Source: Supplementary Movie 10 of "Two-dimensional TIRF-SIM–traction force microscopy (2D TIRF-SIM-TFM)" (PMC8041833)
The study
The authors combine traction force microscopy with TIRF-SIM, a fast super-resolution method, to measure forces that living cells exert on a soft gel. Cells sit on a silicone gel (10 kPa) coated with 40 nm red fluorescent beads; bead movement reports gel deformation.

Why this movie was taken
It belongs to the test on a primary salmon keratocyte (skin epithelial cell) migrating on the gel. The cell itself is not shown. These are computed maps of the change in lateral gel displacement between bead images four frames apart (particle image velocimetry, 12 px = 360 nm windows). Left: from TIRF-SIM images; right: from the matching widefield (WF) images. Colour gives magnitude, 0 (dark blue) to 60 nm (yellow); black arrows are the vector map. Raw images were taken at 2.5 fps; maps are 1.6 s apart (about 0.6 fps), with printed clock 1.6 to 22.4 s. A 5 s pause followed the first 30 raw frames; the clock may not include it. Scale bar 10 µm.

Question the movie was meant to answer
What short-term changes in gel displacement, if any, can be detected during migration, and how do the two imaging modes compare?

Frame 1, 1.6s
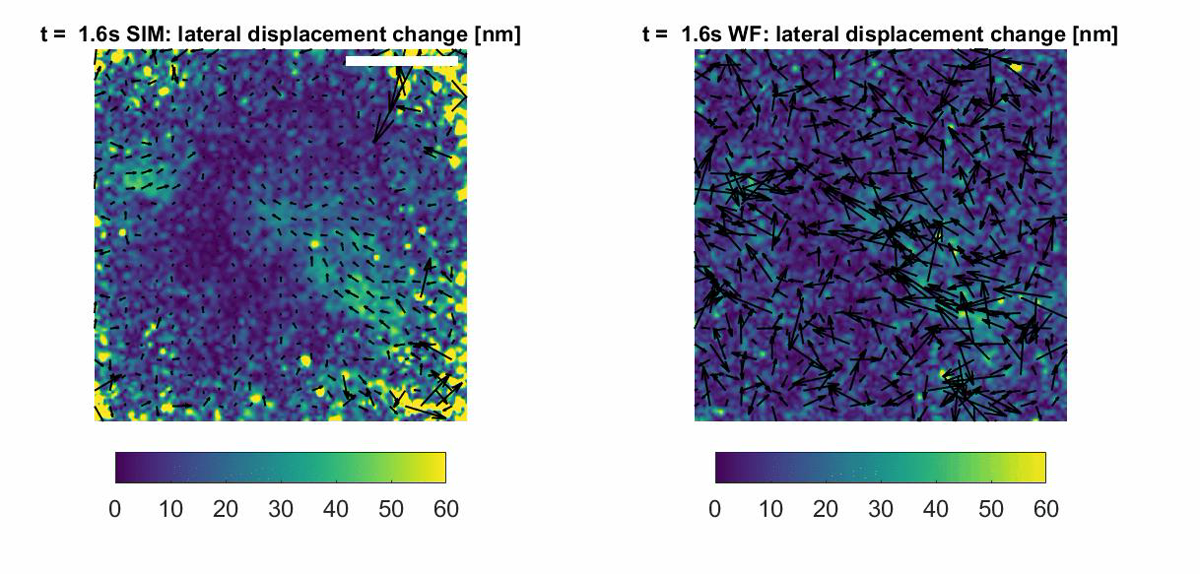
The system is a crawling salmon keratocyte, unseen here, and the elastic gel it grips. In fish keratocytes generally, actin polymerization pushes the broad lamellipodium forward, adhesions couple the actin network to the substrate, and myosin II contraction helps retract the rear; traction is highest at the lateral rear edges and low at the front [PMC6396918]. The gel deforms under these pulls and recoils when grip is lost. Each map shows only what changed over 1.6 s, so a quiet region may still carry a large, steady traction. The experiment asks whether such brief changes rise above measurement noise.

Already the gel is being drawn together from two sides. In the SIM map a continuous band several micrometres wide shifts up-left by about 20–40 nm, and a smaller patch across a nearly still zone moves the other way, rightward, toward it. This would fit a keratocyte's two flanks loading inward through their adhesions, although recoil from an earlier outward stretch would look the same; without the cell outline, I cannot say which. The WF map faintly repeats both regions, supporting real gel motion, but its scattered vectors obscure the pattern. The scattered high values along the SIM margins lack shared direction and are probably tracking or reconstruction error, not traction.

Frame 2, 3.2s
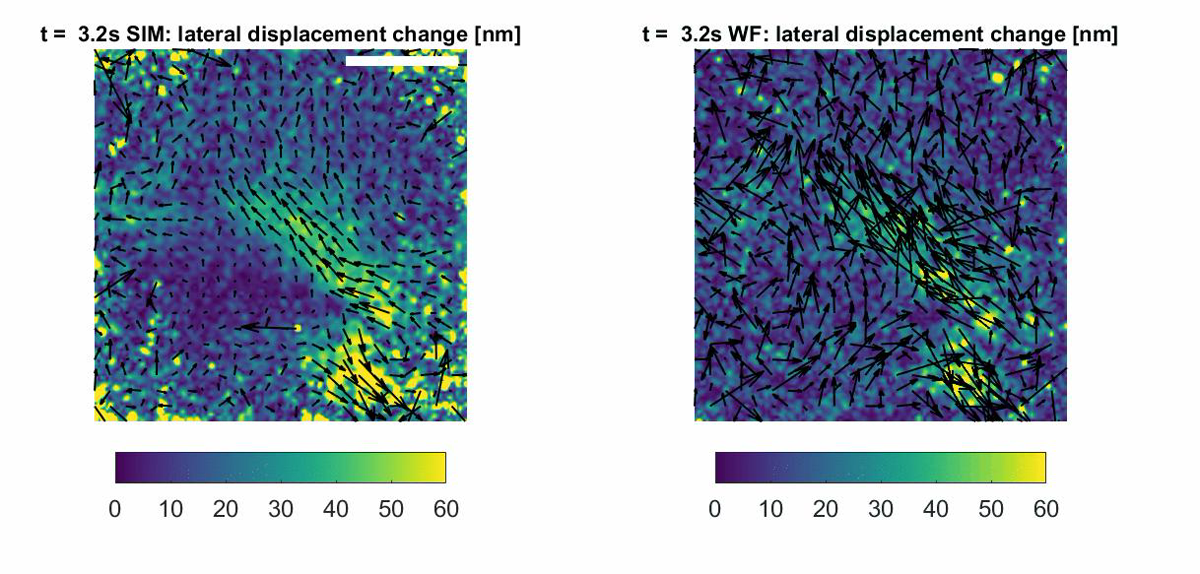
The cell's grip on the gel is changing faster, and on both sides gel is now moving outward beside gel moving inward. The band has strengthened to about 30–50 nm, still up-left and higher at its outer end. Across a gap of only a few micrometres, a newly prominent patch moves the opposite way, down-right, with much of it at or above the 60 nm limit. WF shows both movements, so the reversal is unlikely to be a SIM reconstruction error. A weaker version appears across the field: the smaller patch still moves right and up, while the gel just below it shifts leftward by roughly 20–35 nm.

The gel is therefore stretching, or relaxing from compression, between each pair of sites. Probably adhesions at the rear of a flank slipped, letting the gel recoil outward, while adhesions farther in took up load; relaxation of contraction between the sites would also fit. An ordered upward motion of about 10 nm also covers the upper region and reaches the far lower left. Because it is alike on opposite sides of the field, it is probably slight stage drift, which also tilts the band's vectors upward, rather than elastic spread from the burst.

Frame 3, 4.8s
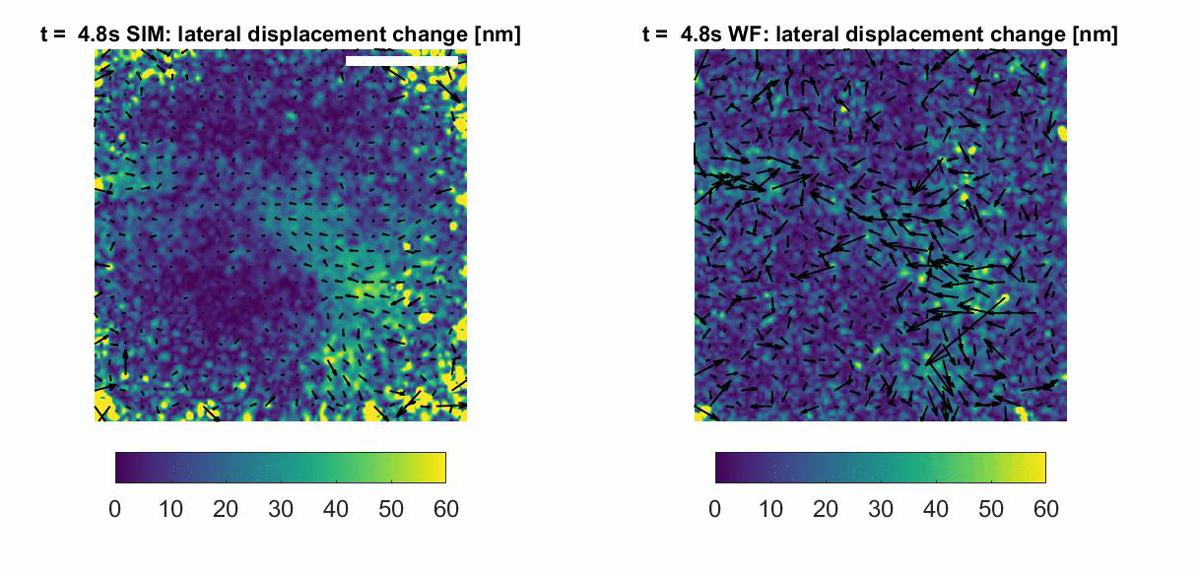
The burst of gel movement is subsiding, and what remains looks more like a pull from two sides. The band shifts by about 20–35 nm, a little more at its outer end, and now points nearly leftward. Much of that turn comes from the loss of the upward drift seen at 3.2 s, so the pull itself has changed direction little. On the far side of the still central zone, the smaller patch moves rightward, most clearly in WF, and more firmly than before, so the two regions converge. This would fit a keratocyte's flanks pulling inward through myosin-driven contraction, although recoil from an earlier outward stretch could look the same.

The strong opposing patch has weakened to roughly 30–40 nm but still moves down-right. Because neither it nor the band has reversed, the gel has not sprung back: the earlier shift was probably a lasting change in load, with adhesions now slipping or tightening more slowly. The ordered motion in the upper region has nearly vanished while the local pulls persist, which again marks it as drift.

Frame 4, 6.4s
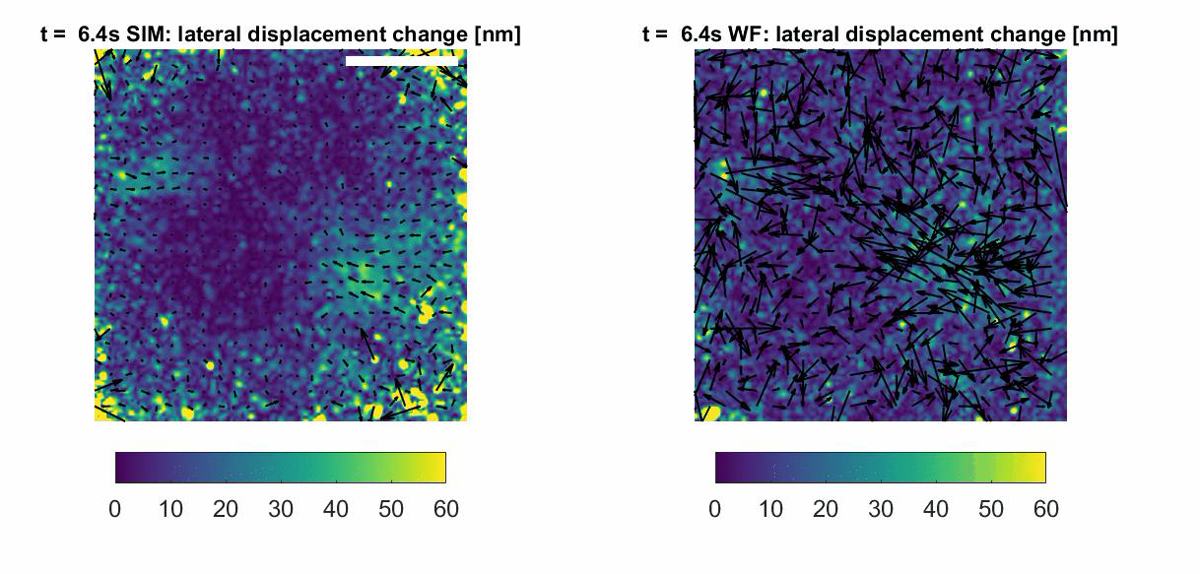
The keratocyte's gel deformation has settled into two main sites about 20 µm apart that keep moving toward each other. In the SIM map, the band's inner end has gone quiet while its outer part still shifts leftward to slightly up-left by about 30–45 nm. The smaller patch across the still zone again moves by about 20–35 nm, and WF confirms that it goes rightward.

A single elastic recoil should be over quickly, so same-direction motion in successive maps favours continuing load or stepwise slip. The spacing would suit a keratocyte's two flanks pulling inward. The cell's advance could also contribute, by carrying a steady traction pattern over new gel.

The opposing patch has faded close to the noise, leaving only a weak down-right motion of about 15 nm and no rebound. Its load is probably still being let go slowly after the burst at 3.2 s. WF arrows look longer everywhere, but its magnitudes have not risen to match, so this is probably arrow scaling rather than a stronger pull.

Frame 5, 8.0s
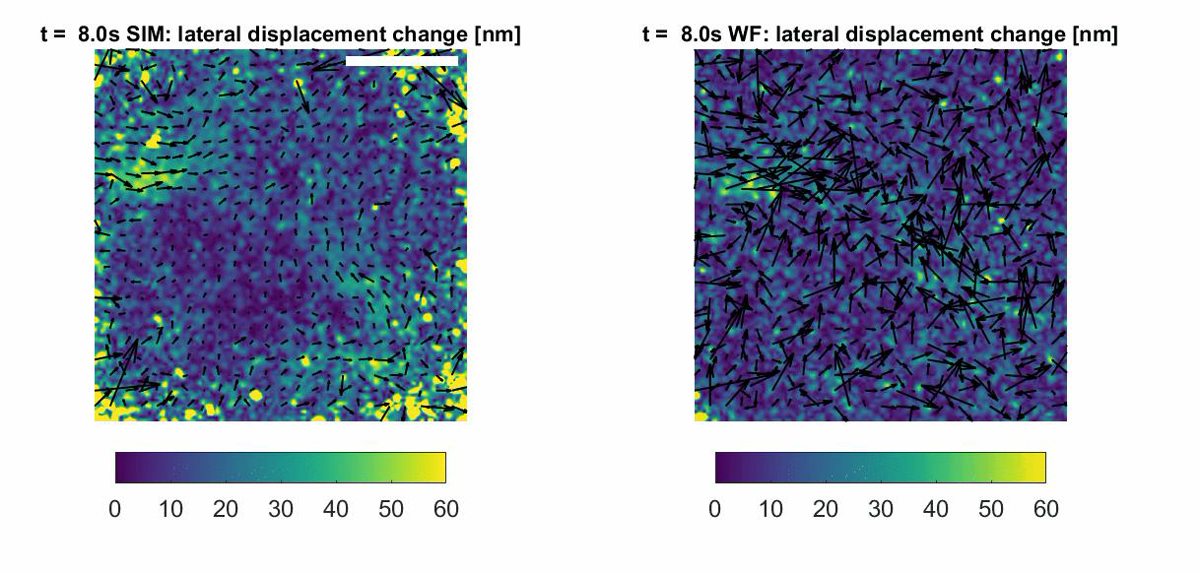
The two presumed flanks keep drawing the gel inward, and the apparent surge on the left is partly drift. The smaller patch has broadened and moves rightward by about 35–55 nm in the SIM map, with WF agreeing, while the band has faded to roughly 20–35 nm and tilted more steeply up-left. In the same map, however, gel far from both sites, at opposite corners of the field, also moves right and up by about 6 nm in all. This common shift adds to the rightward patch, subtracts from the leftward band and tilts the band upward. Allowing for it, the two inward pulls differ only modestly, and the maps do not show load passing from one side to the other.

Adhesions under both sites are probably loading, or sliding inward, under myosin tension; recoil from an earlier outward stretch remains possible but grows less likely as the same directions recur. Just below the left patch the gel shifts weakly outward, and beyond the lower end of the band a weak rightward motion remains, so slow release probably continues behind both pulls. The ordered rightward-to-upward motion in the formerly still centre matches the common shift and needs no elastic explanation.

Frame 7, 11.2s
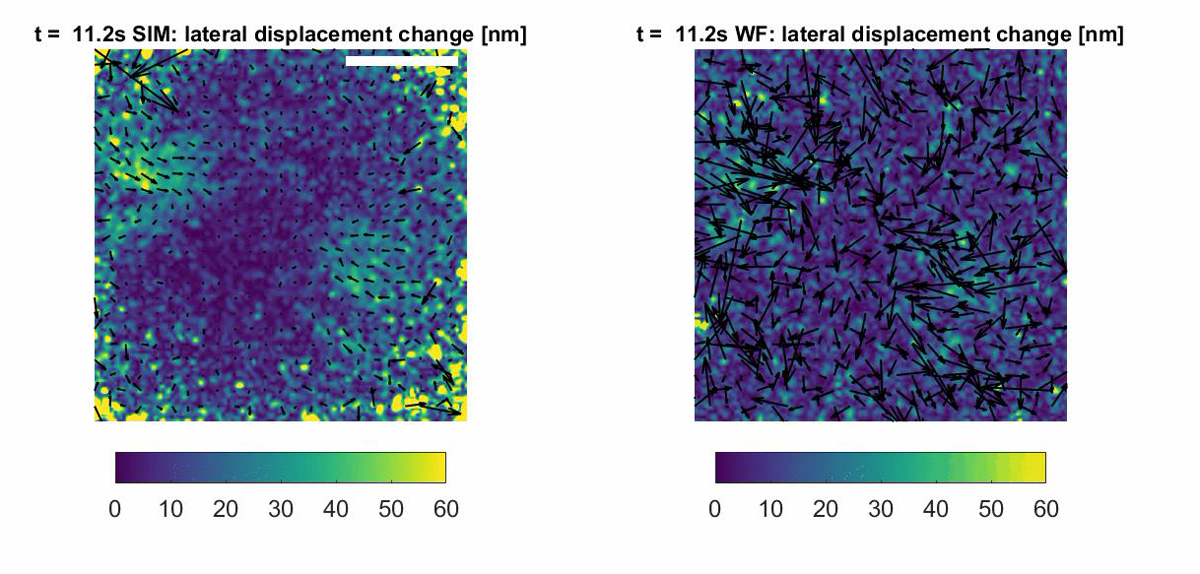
The keratocyte's two presumed flanks are drawing the gel inward together, while on the left a release-like zone has formed behind the pull. At 9.6 s the left patch still moved rightward, and gel just below it moved the opposite way, outward, by about 20–35 nm; WF repeats this. The band opposite sharpened into a narrow, up-left streak. By 11.2 s the patch moves rightward and slightly down by about 30–55 nm, the zone below it still goes leftward more faintly, and the band is broader and nearly leftward at 25–40 nm. A weak down-right motion lies below the band. The swings in vector direction between these two maps mostly follow a small common drift, first up and then down by about 5 nm.

The gel between the flanks is almost still, as expected if opposing pulls balance there. Inward steps of tens of nanometres in map after map fit poorly with recoil from one release. Probably myosin tension is increasing through persistent adhesions, or the advancing cell is carrying its traction pattern over new gel. Outward motion beside the inward pull favours the second, with rear adhesions slipping or letting go.

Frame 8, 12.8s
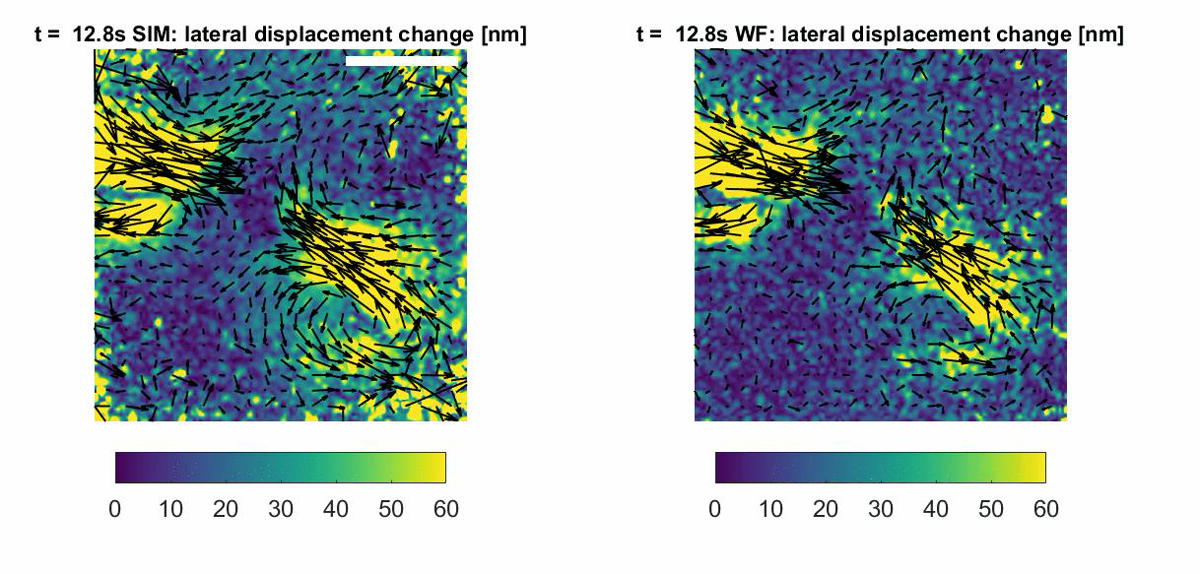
The keratocyte is still pulling the gel inward from both presumed flanks, and behind each pull the gel keeps moving outward. The left patch goes rightward and slightly down and the opposite band goes up-left, both beyond the 60 nm limit. This need not be a sudden contraction. In the companion recording of the same cell, nearly all of the shift falls in the one step that contains the 5 s pause, in which the cell itself jumps forward by about 0.7 µm. The beads there move inward by roughly 100–120 nm over about 6.6 s, which is the earlier pace of some 25–30 nm per 1.6 s.

The longer interval makes the four-part pattern unmistakable. Just below each inward streak, on the same side of both, a smaller zone moves outward, and WF shows all four regions. Weaker versions appeared at 3.2 s on both sides and on the left at 9.6 s. Fresh loading beside unloading favours a traction pattern carried along by an advancing cell, probably toward the top of the field, with rear adhesions slipping or letting go so that gel recoils.

Weaker vectors curling around the streaks and fanning up-right fit elastic gel yielding sideways.

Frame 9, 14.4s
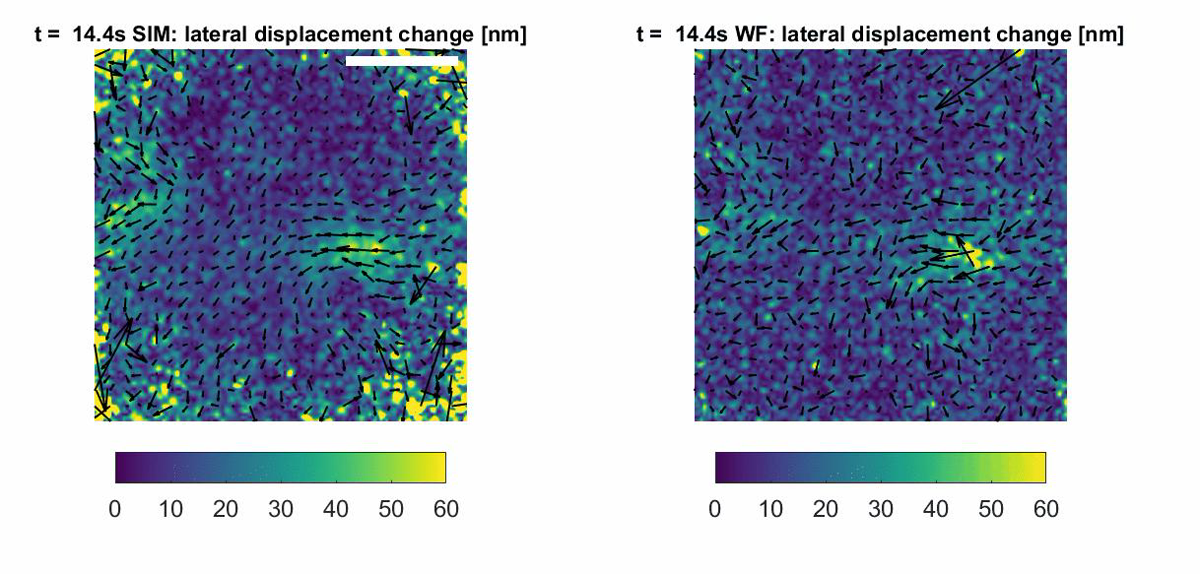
The keratocyte's pull on the gel has dropped back to its earlier pace and is stronger at the right presumed flank. There the gel still moves inward, almost straight left, by about 35–60 nm in a narrow streak that WF also shows. Because neither inward streak has reversed, the gel keeps most of its new deformation. The fall from beyond 60 nm to the earlier range supports reading 12.8 s as motion summed over the pause, not a sudden contraction.

Gel far from both flanks now moves left and down by about 10 nm, alike at opposite corners and through the centre, so this is probably stage drift. It trims the left flank's rightward shift to a weak down-right motion of roughly 20–35 nm and exaggerates the outward zone below it, which goes left and slightly down by about 30–45 nm. Allowing for drift, the left flank still loads inward with a modest outward zone behind it. The right outward zone is no longer clear in the map, partly because the drift opposes it. Adhesions at the rear of both flanks are probably still slipping or releasing slowly as those ahead take up load, consistent with a cell advancing upward.

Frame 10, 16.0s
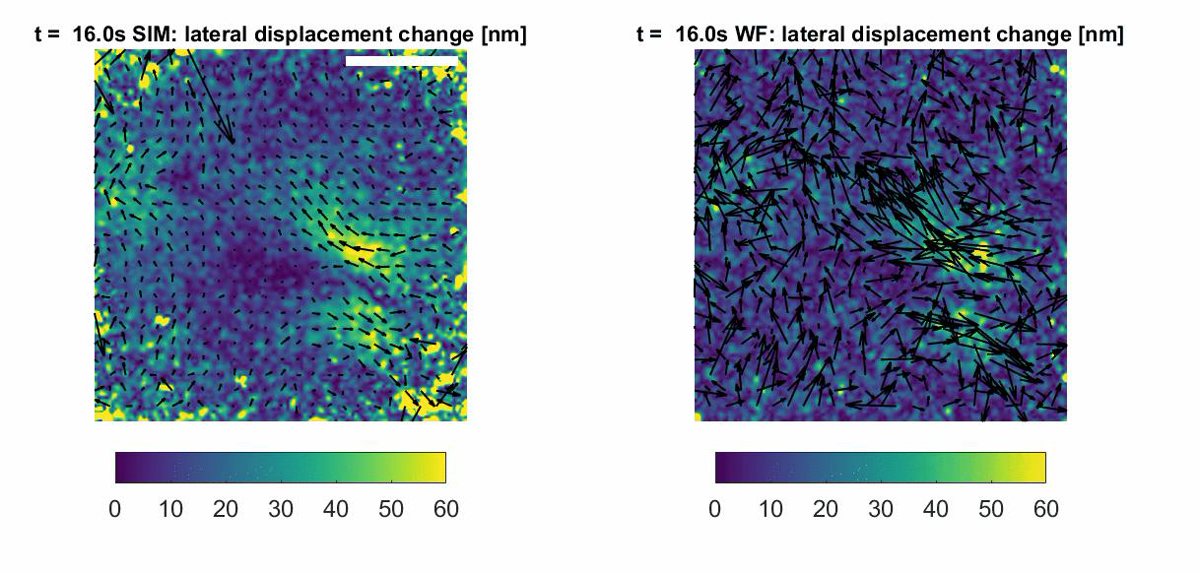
The right presumed flank is now loading and unloading strongly at once. The inward streak has strengthened to 60 nm or more at its core, and its motion fans from leftward to up-left over a wider area. A few micrometres below, across a narrow quiet strip, the gel moves outward, right and down, by about 30–50 nm, where no clear outward zone was visible at 14.4 s. WF shows both, though its longer arrows again do not match its magnitudes.

This strong pairing returns within an ordinary 1.6 s interval, so it does not depend on the pause. Rear adhesions are probably slipping or releasing while adhesions ahead take up myosin-driven load, as expected if the cell advances upward. Since the flank can exceed 60 nm in 1.6 s, the peak at 12.8 s could also have included a real burst.

On the left the vectors point up-right above and up-left below. Much of their upward part matches a motion of about 5–12 nm found across the rest of the field, probably drift. Beneath it the left flank still moves inward, with weak outward motion behind it. Both sides therefore keep the same pattern, and what differs is its strength, greater on the right.

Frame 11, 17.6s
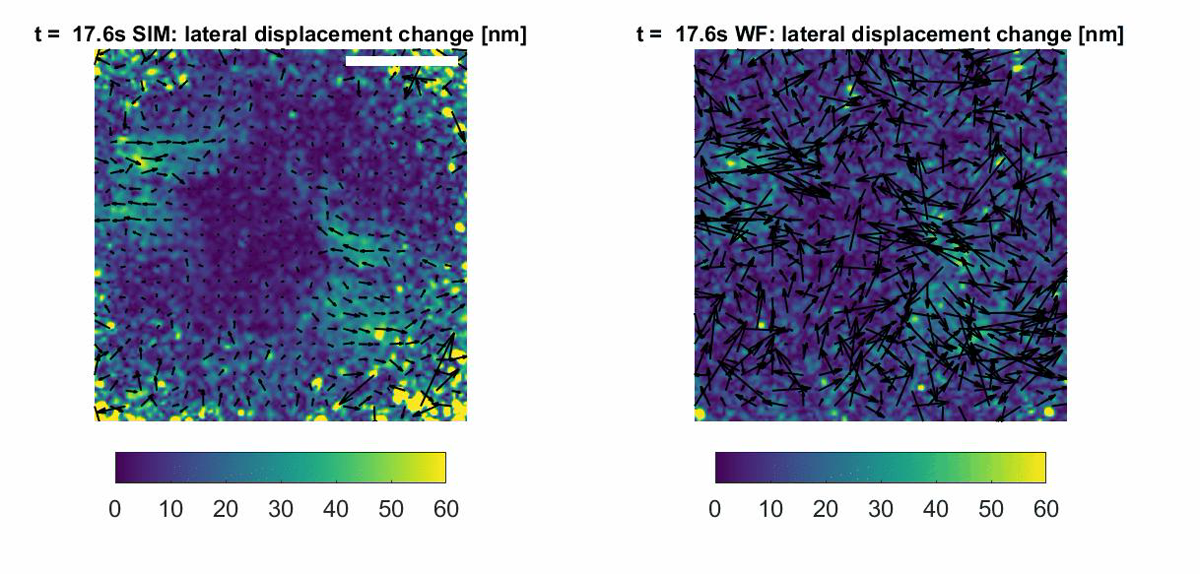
The keratocyte's two presumed flanks show loading beside unloading at more equal strength, because the right has eased and the left has firmed. On the left, the inward streak moves right by about 30–50 nm, with a zone just below moving mainly outward, to the left, at 25–40 nm. On the right, the inward pull has eased from 60 nm or more to about 25–40 nm, while the gel below still moves outward, now more directly rightward, at 30–45 nm. WF repeats the four-part pattern, though less clearly at lower left.

This is the 12.8 s pattern within an ordinary interval, so summing over the pause did not create it. A traction pattern carried toward the top of the field would explain it: adhesions ahead take up myosin-driven load while those behind slip or release. The changing strength suggests uneven adhesion turnover on each side. The gel between is nearly still, and the common upward motion has largely gone, which unmasks the left-hand pair and supports reading that motion as drift.

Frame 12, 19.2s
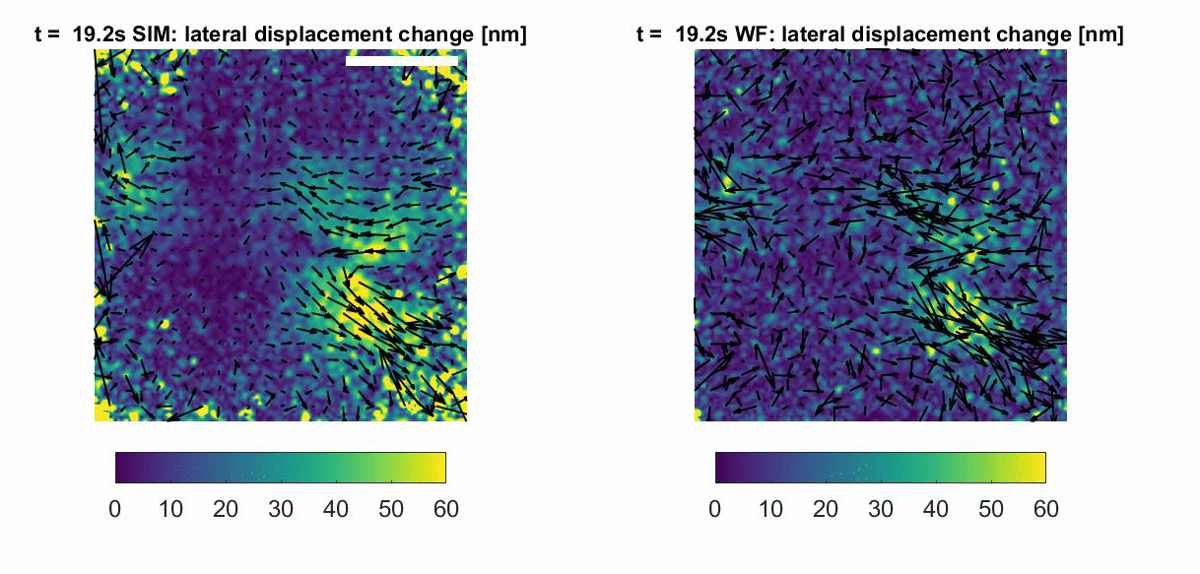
The right presumed flank has produced the clearest release-like event since 3.2 s. Behind its inward pull, the gel's outward motion has jumped from 30–45 nm to 60 nm or more and swung from rightward to down-right. About 5 µm ahead, inward motion has broadened to about 30–45 nm, peaking near 60 nm beside the outward zone. WF shows both movements.

Rear adhesions there probably slipped or detached together, letting stretched gel recoil, while myosin tension shifted onto adhesions ahead. Simple drift cannot move neighbouring regions in opposite directions, but the maps alone cannot tell a full detachment from a large slip. The resemblance to 3.2 s suggests that rear release comes in bursts on top of slower, continuing turnover.

On the left, the inward streak has weakened, while outward motion of roughly 25–45 nm persists below it, so the flanks again differ in strength. Weaker leftward motion reaching toward the centre is probably elastic spread from the right-hand pull.

